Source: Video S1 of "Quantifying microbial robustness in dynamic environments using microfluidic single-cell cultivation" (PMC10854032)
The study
The authors grow budding yeast (Saccharomyces cerevisiae CEN.PK113-7D) in microfluidic chambers, switch the medium between feast (20 g/L glucose) and starvation (no glucose), and measure growth, cell shape and intracellular ATP, and how stable these are over time and between cells.

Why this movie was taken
It compares one replicate chamber per condition. Six panels: top row control (constant feast), 1.5 min, 6 min; bottom row 12, 24, 48 min. The label is the time between medium switches; total feast and starvation time is the same in all oscillating chambers. Switching starts at 4 h; before that is ordinary cultivation. Cells carry the ratiometric ATP biosensor QUEEN-2m (uvGFP/GFP signal), overlaid on phase contrast. In the paper's stills of this setup green means low ATP and blue high; the video appears to use the same colours. Cells grow as a monolayer in chambers about 80 by 90 µm, inoculated with a few cells each. One image every 8 min, so the fastest switches are undersampled; printed clock 00:00 to 24:00 h. Scale bar 15 µm.

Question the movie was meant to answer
Do growth, cell shape and ATP signal differ between constant feast and the different switching intervals, and if so how?

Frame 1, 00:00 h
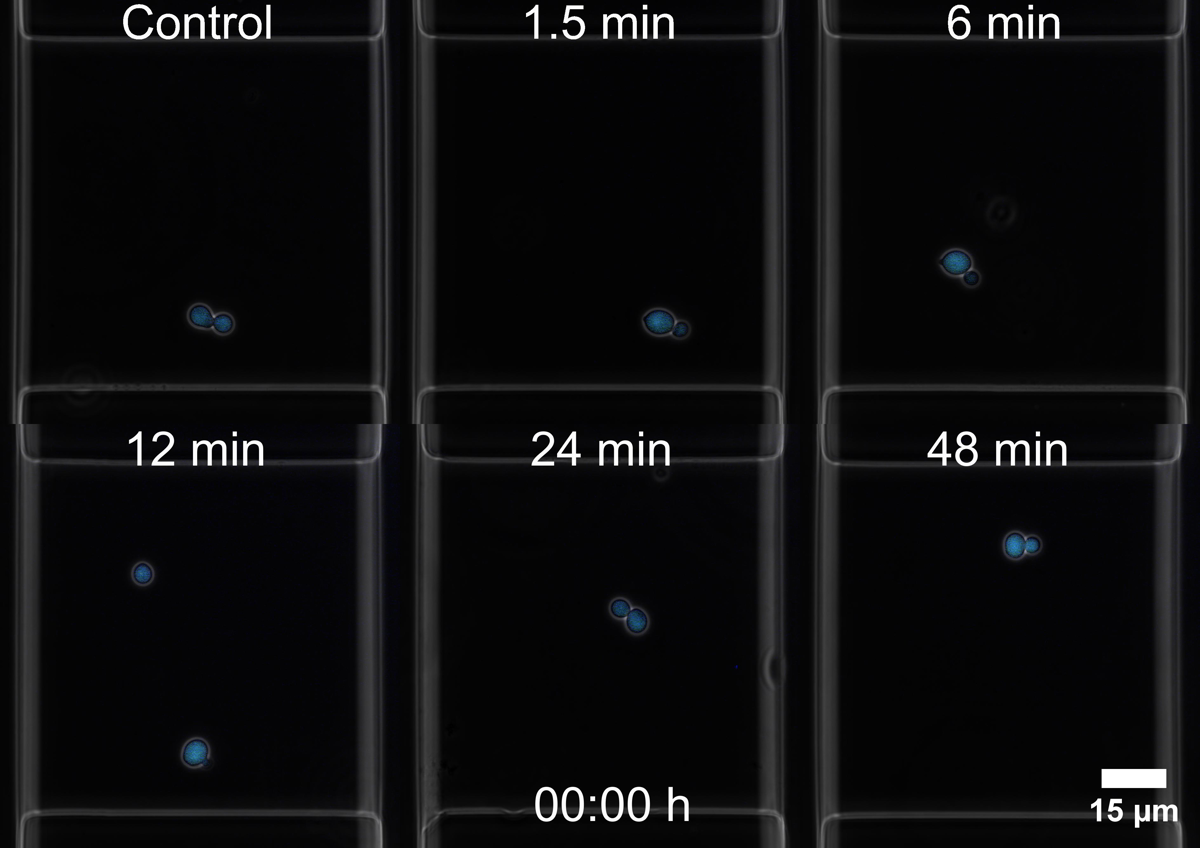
Each chamber holds a founding unit of budding yeast, one or two cells whose descendants will fill it as a monolayer. At 20 g/L glucose, *S. cerevisiae* is known to ferment even with oxygen present: glycolysis supplies most of its ATP, which pays for biosynthesis, bud growth and proton pumping by Pma1. Removing glucose cuts that supply; in other work ATP fell about sevenfold within 30 s (PMC7618711). The cell must then slow its consumption, draw on stored carbohydrate or respire what remains. QUEEN-2m follows this balance because ATP binding shifts the excitation of its GFP, so the uvGFP/GFP ratio rises with ATP. The experiment asks whether the same total starvation affects growth, shape and ATP differently when delivered in short or long bouts.

Switching is still 4 h away, so all six chambers are equivalent now. The sensor reads toward its high-ATP end in every founder, consistent with glucose-fed cells. Their cell-cycle stages differ. The 1.5 and 6 min mothers each carry a small attached cell and form a slight point on the opposite side, probably a new bud site, so the attached cell is probably a daughter not yet released. The control, 24 and 48 min chambers each hold a pair. The 12 min chamber holds one unbudded cell and, apart from it, a larger cell with a very small bud. With so few founders, these differences alone could offset later colony sizes, so each colony's size when switching starts will be the fairer baseline.

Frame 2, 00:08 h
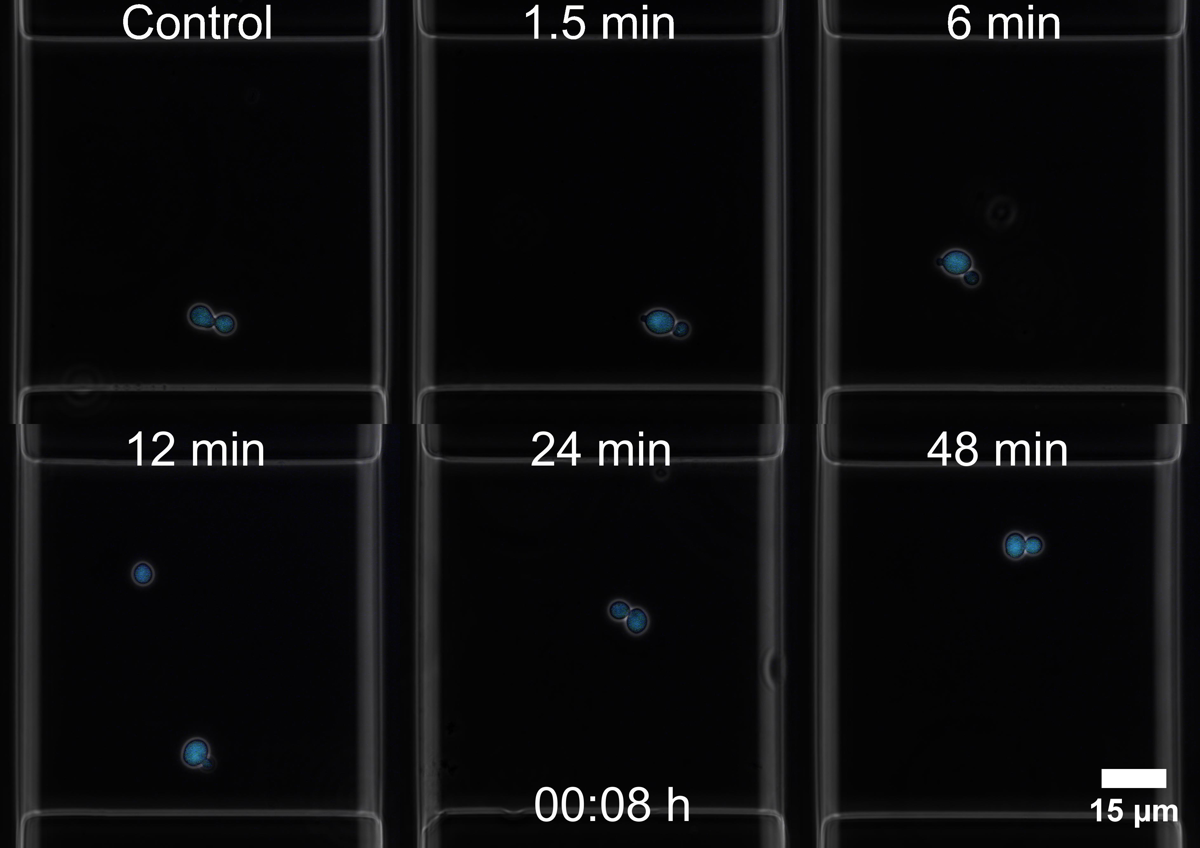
Two mothers have visibly entered a new division cycle. In the 1.5 and 6 min chambers, the slight point on the mother's far side has become a tiny round bud, opposite the small attached cell. A yeast cell normally grows one bud per cycle, so those small cells are probably daughters past cytokinesis, still stuck at the septum. The lower 12 min founder is a little further on: the small bud it already carried has enlarged.

Known biology fits this order. G1 cyclins drive Cdk1 past Start, Cdc42 polarises actin, and secretion pushes wall and membrane out at one spot. A large mother reaches Start soon after dividing, whereas a small daughter must first grow, and neither small daughter has budded.

The smaller member of the 48 min pair is also enlarging, so it is either a late bud or a young daughter still gaining size. The control and 24 min pairs and the upper 12 min cell barely change. The sensor stays toward high ATP in the established cells; the new buds are too small to read reliably.

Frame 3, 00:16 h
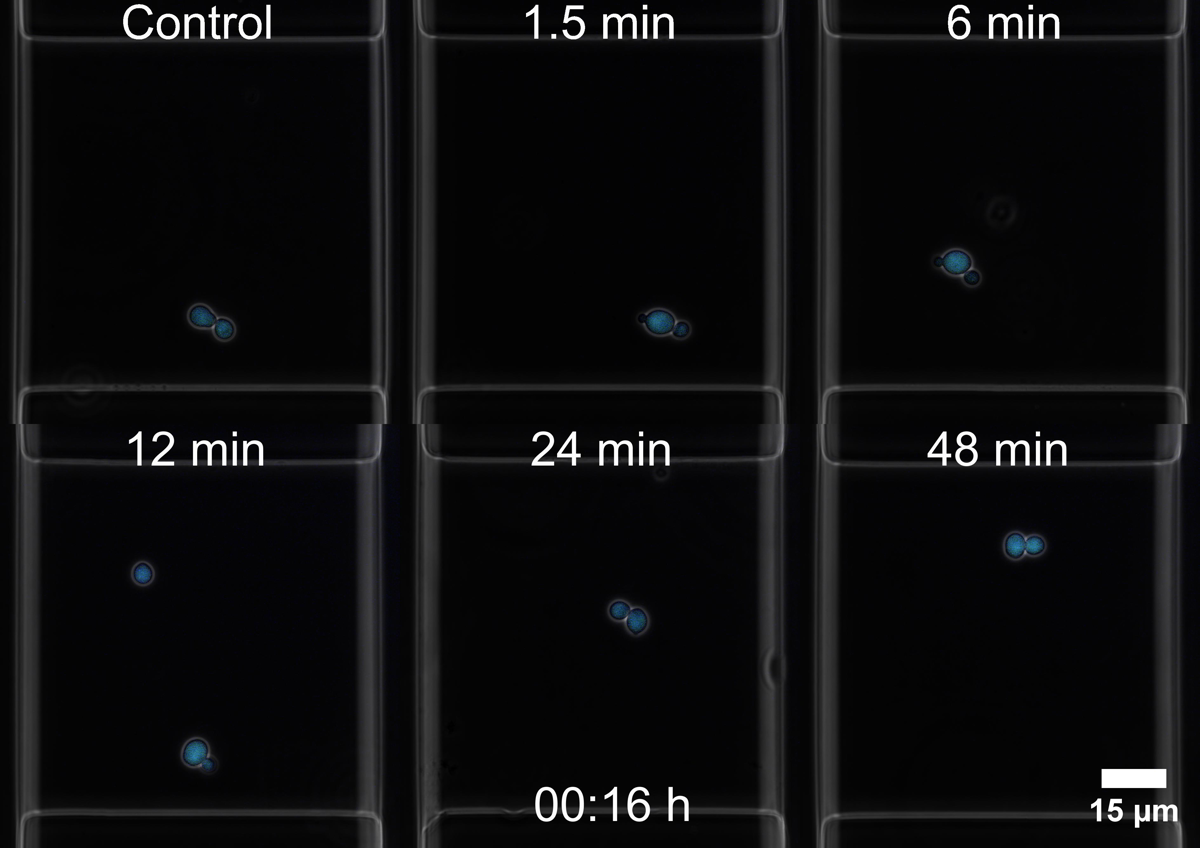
The three small buds are now growing: those in the 1.5 and 6 min chambers are distinct small knobs, and the one on the lower 12 min founder has enlarged too. Secretory vesicles are probably still being steered into each bud along actin cables, so the mother's biosynthesis goes mainly into the bud while she keeps her own size. The smaller member of the 48 min pair also keeps gaining size, while its partner does not.

The larger cell in the 24 min pair has become slightly pointed on its side away from its partner, probably a fourth bud emerging. In the control, the smaller cell has swung around its junction with the larger one. A hinge this loose suggests that cytokinesis is over and that chitinase and glucanases are loosening the septum, so this pair is probably mother and daughter rather than one budded cell.

The upper 12 min cell shows no bud. The sensor stays toward high ATP in the established cells, so bud growth brings no visible energy drop.

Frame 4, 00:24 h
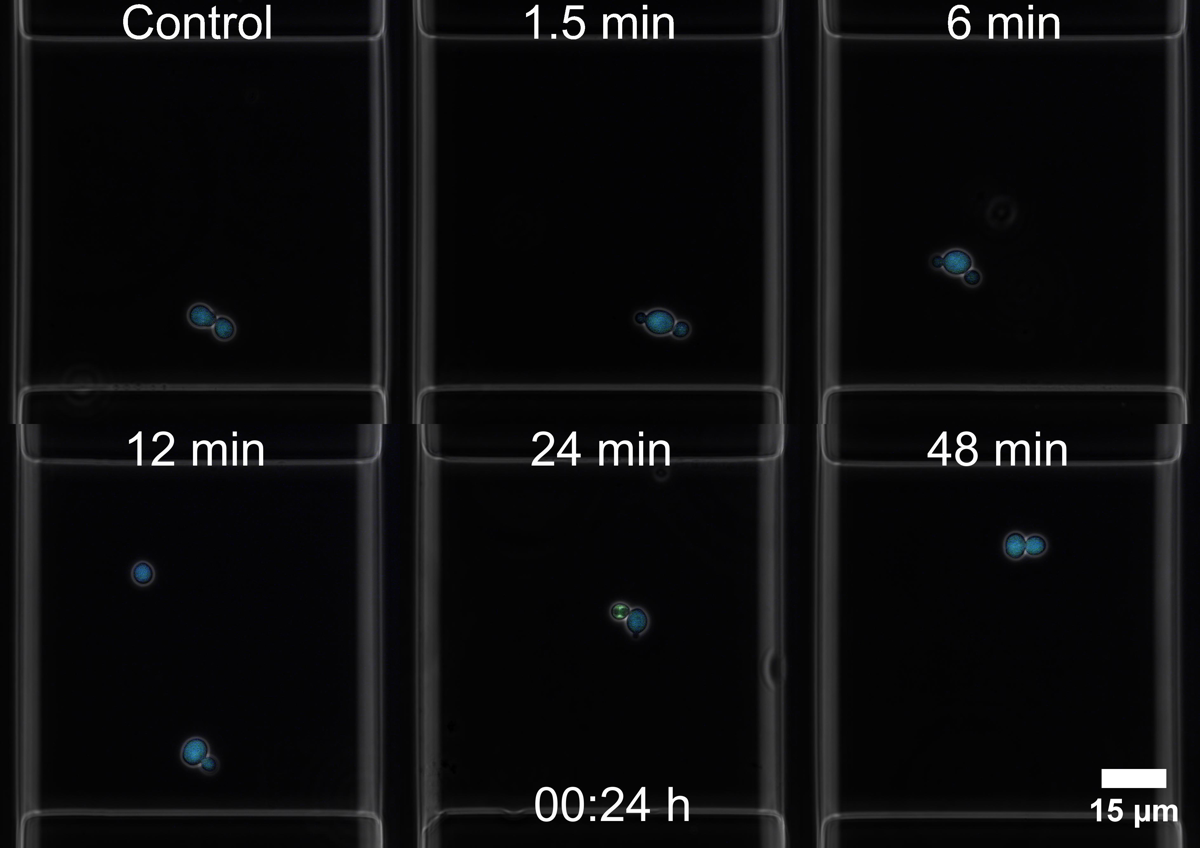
The smaller cell in the 24 min pair has abruptly changed state: within 8 min its sensor signal has flipped from the high-ATP to the low-ATP end. The even cytosolic signal has also become patchy, with dark areas inside, and the cell has turned unusually bright in phase contrast, so its refractive index or focus has changed along with its sensor reading. This is not programmed starvation, since switching is hours away and its touching partner still reads high ATP in the same medium. A single frame cannot tell a passing energy dip from the start of death. A sudden loss of water or membrane integrity could change both readings; a stalled, unbalanced glycolysis, known in a subpopulation of yeast moved to excess glucose after starvation (PMC7815144), could lower ATP. The ratio in so disturbed a cell is a rough guide. The contrast with its partner implies that the two cytoplasms are already separated.

That partner confirms the fourth bud, now a small knob where its wall was pointed. The buds in the 1.5, 6 and 12 min chambers keep enlarging. The control pair and the upper 12 min cell barely change, and the two members of the 48 min pair are now nearly equal in size.

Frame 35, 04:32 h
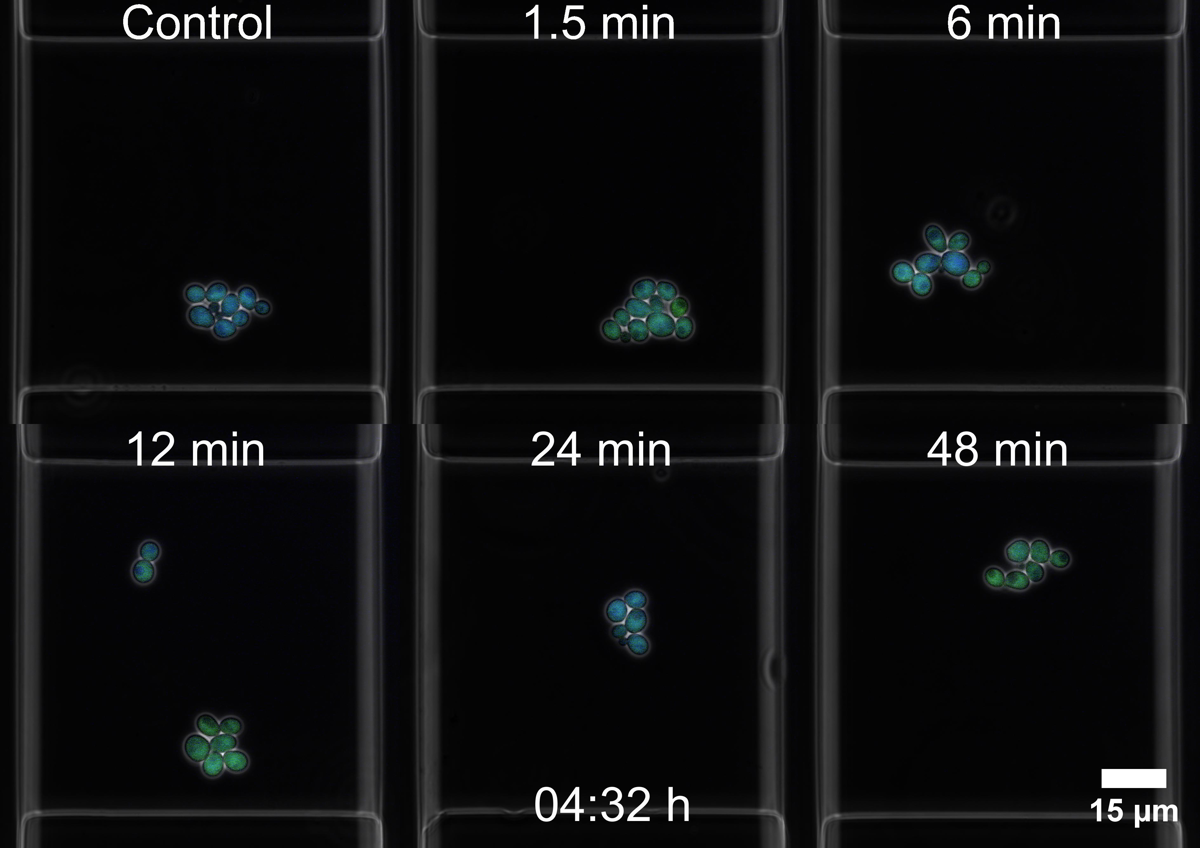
Glucose switching is now driving ATP in phase with the medium. At 04:00 the sensor falls in every switched chamber at once, so the regime starts with starvation, while the constantly fed control stays high. The 48 min colony has stayed low since; the 24 min colony regained high ATP by 04:24. The 1.5, 6 and 12 min colonies fell at 04:00, recovered by 04:16 and fell again at 04:24. That is every third frame, when all three schedules return to the same phase, so even the undersampled chambers follow their switches. These cells are probably too glucose-repressed to respire enough to cover consumption, while refeeding restarts glycolysis within one frame. In the 12 min chamber, the upper pair reads higher than the lower cluster, so cells differ under shared medium.

Growth before switching set the baseline at roughly 8–13 cells in most chambers and about six in the 24 min one. The 48 min colony had eight cells at 03:52 but six at 04:00: two edge cells vanished as switching began, probably carried off by the flow. These gaps are therefore not growth effects of starvation. The patchy 24 min founder did not die: by 00:40 its signal was even and close to its partner's, so its low reading was transient.

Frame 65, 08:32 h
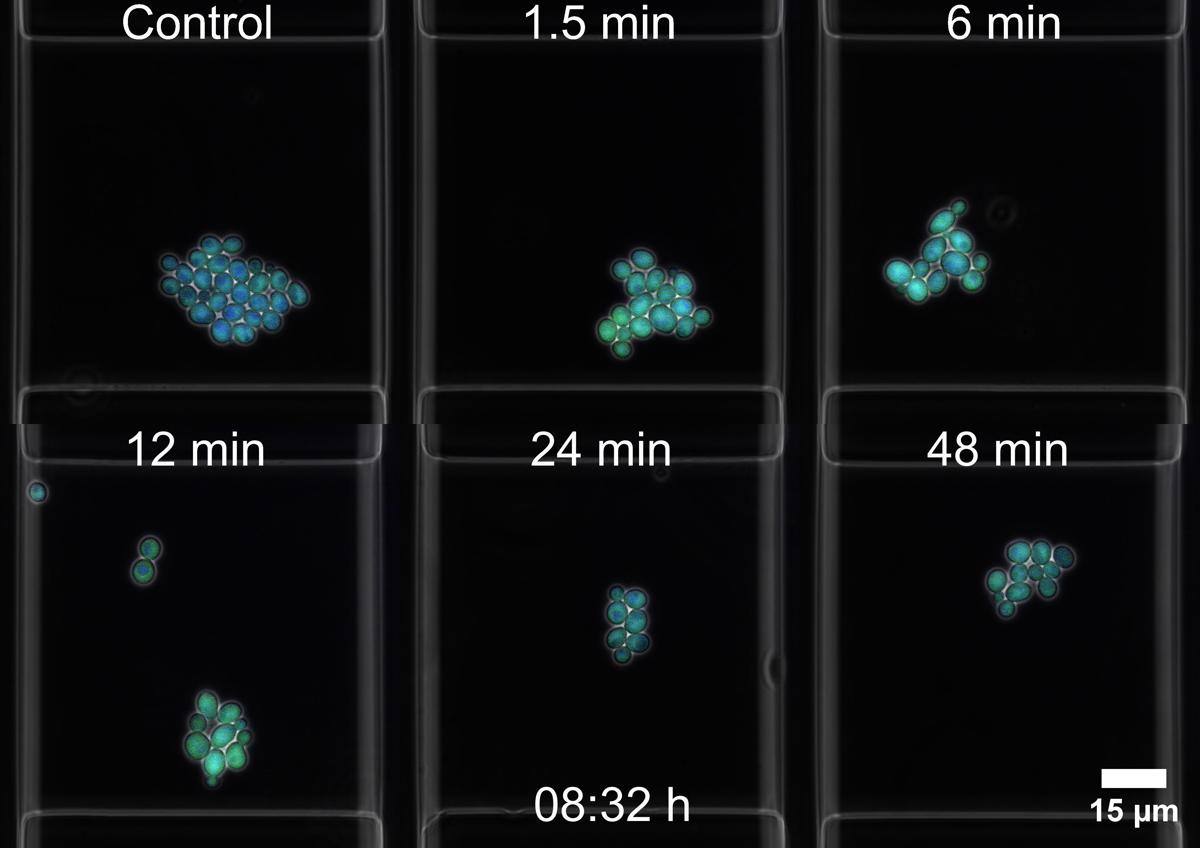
Intermittent glucose is now slowing proliferation. Over four hours the control has grown roughly threefold, to about 30 cells. The switched colonies gained less: about 12 to 17 cells at 1.5 min, 9 to 13 at 6 min, 6 to 10 in the lower 12 min cluster, 6 to 11 at 48 min and only 6 to 7 at 24 min. Fed half the time, they would be expected to grow about 1.7-fold, so lost feeding time may explain most of the deficit, least convincingly at 24 min. These counts are too small to rank the intervals.

The ATP response remains reversible but is changing. The 1.5 min colony still drops fully every third frame, whereas the dips at 6 min and in the lower 12 min cluster have become much shallower within a few hours, as if those cells now save ATP or make some without glucose. The 24 min colony still falls deeply in each starvation bout and is high again after refeeding. The refed 48 min colony has also recovered, though below the control's level.

In the 12 min chamber the lower cluster keeps budding, but the upper pair is still two unbudded cells, perhaps stalled before Start. The lone cell now at the wall is not their daughter: it came into view at the far edge of the chamber at 07:36.

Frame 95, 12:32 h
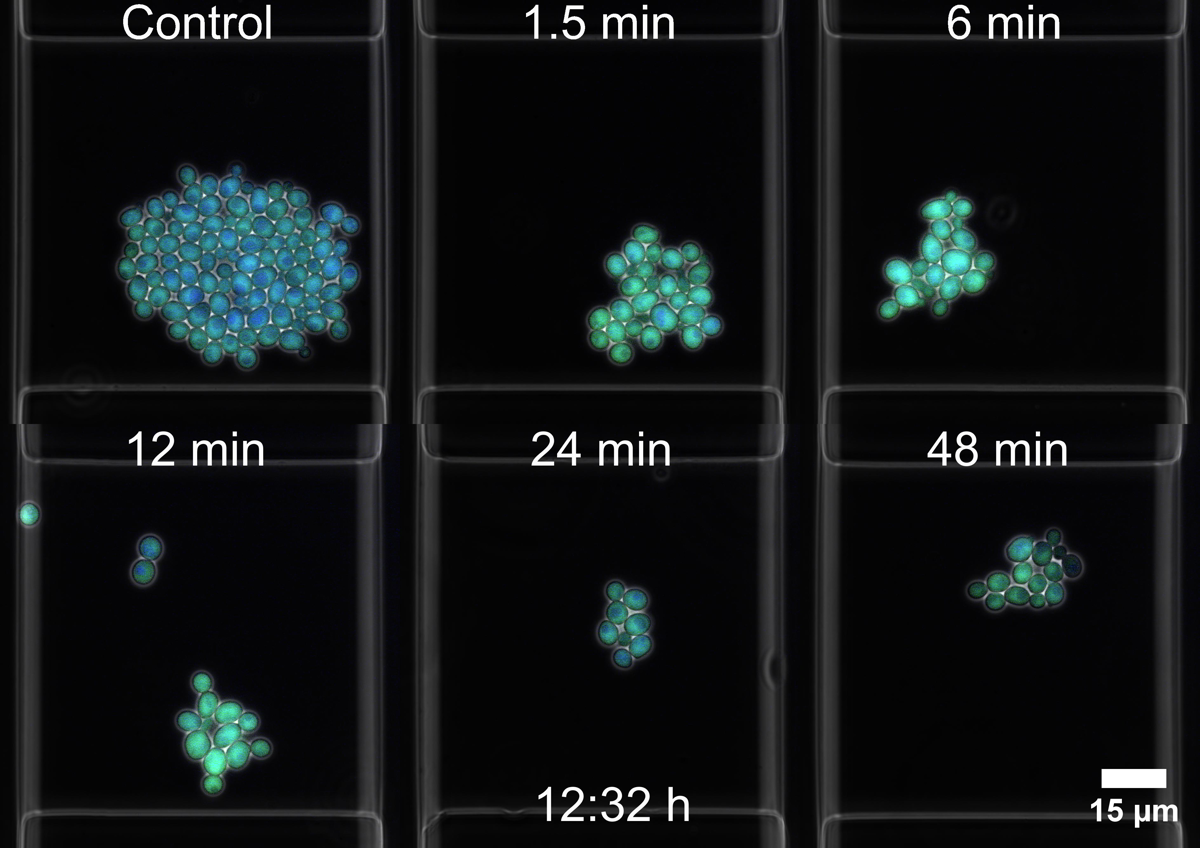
Energy recovery and proliferation have come apart. The control has more than tripled, from about 30 to roughly 100 cells, while the 1.5 min colony gained about two-thirds, the 6 min colony about half and the lower 12 min cluster a fifth to a third. The 24 min colony went only from seven to eight cells, although its ATP still falls in starvation and rises within minutes of refeeding. Lost feeding time alone would predict near-doubling, so my earlier explanation is insufficient there. Repeated starvation probably also delays cell-cycle entry, for instance if PKA and TORC1 signalling recovers more slowly than ATP, but a small founder group could contribute.

The 12 min upper pair remains unbudded too, with ATP above the lower cluster's, so energy charge alone is not limiting it.

The 48 min colony has budded to about 14 cells. An edge cell there has faded over several hours to a weak sensor signal, yet it put out a bud at about 11:30, and that bud is dim as well. It is therefore alive and probably making less sensor, so that growth and division dilute what remains. Its neighbours, starving by schedule, vary in ATP without a uniform collapse, perhaps because some now respire.

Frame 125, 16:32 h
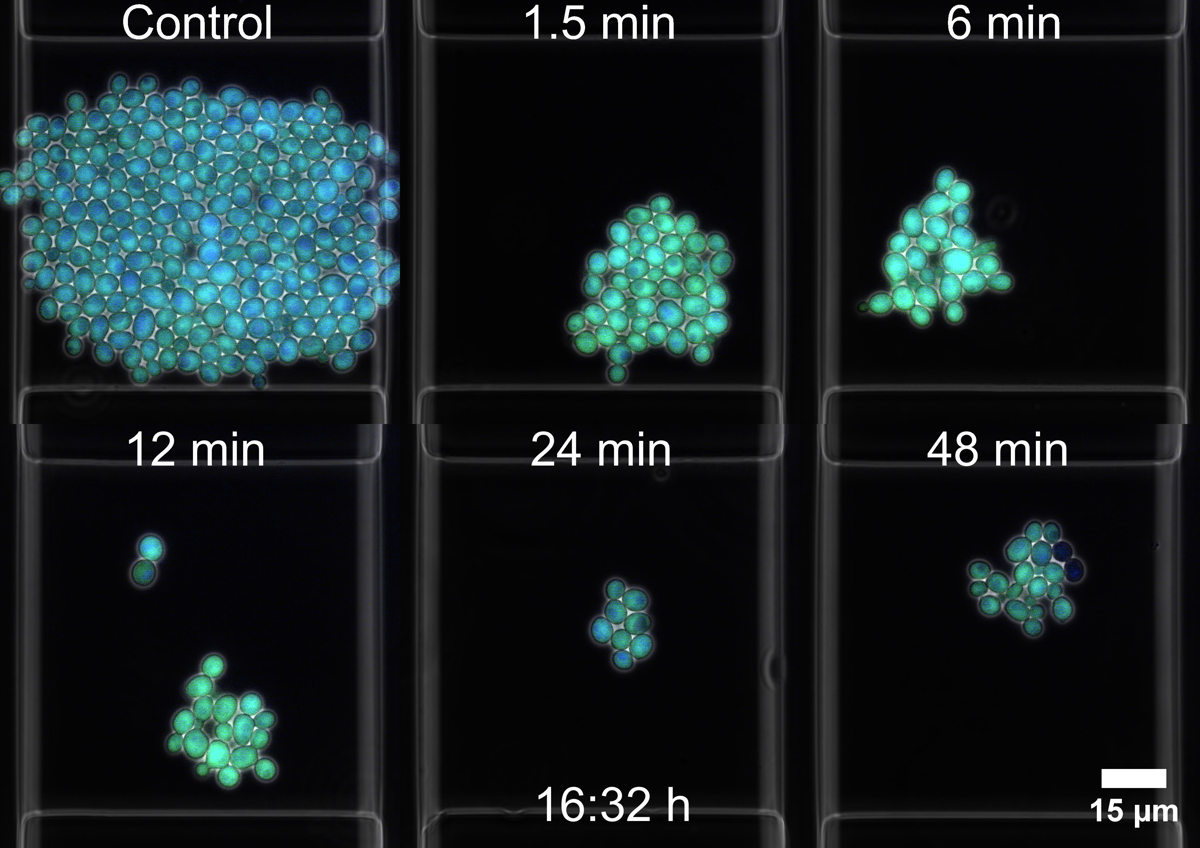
Very short starvation bouts probably suffice to lower ATP sharply without stopping growth. The 1.5 min colony read low at 16:24 and had recovered by 16:32, as it has every third frame since 04:00, so its cells follow their rapid switches. That fits other work in which yeast ATP fell within 30 s of glucose withdrawal (PMC7618711). Its dips are less deep than at first. Yet this colony is the fastest-growing switched one, from about 30 to 50 cells. Perhaps each bout ends before cells dismantle their PKA/TORC1-driven growth programme.

The 6 min, lower 12 min and 48 min groups gained roughly a third to a half. The 24 min colony still has eight cells, but their total area grew by about a fifth, so they gain mass without dividing; their starvation lows are also rising. Because 48 min outgrew 24 min, interval length alone does not explain arrest. The 12 min upper pair remains unbudded.

The constantly fed control has grown about 2.5-fold and nearly fills its chamber. Some cells now extend past the side walls, so later counts may miss escapees.

The dim 48 min mother and her bud are now almost free of sensor signal, but the bud has grown from about 3 to nearly 5 µm. Their faint remaining signal still rises with each feeding, so they are living cells that have largely lost the sensor.

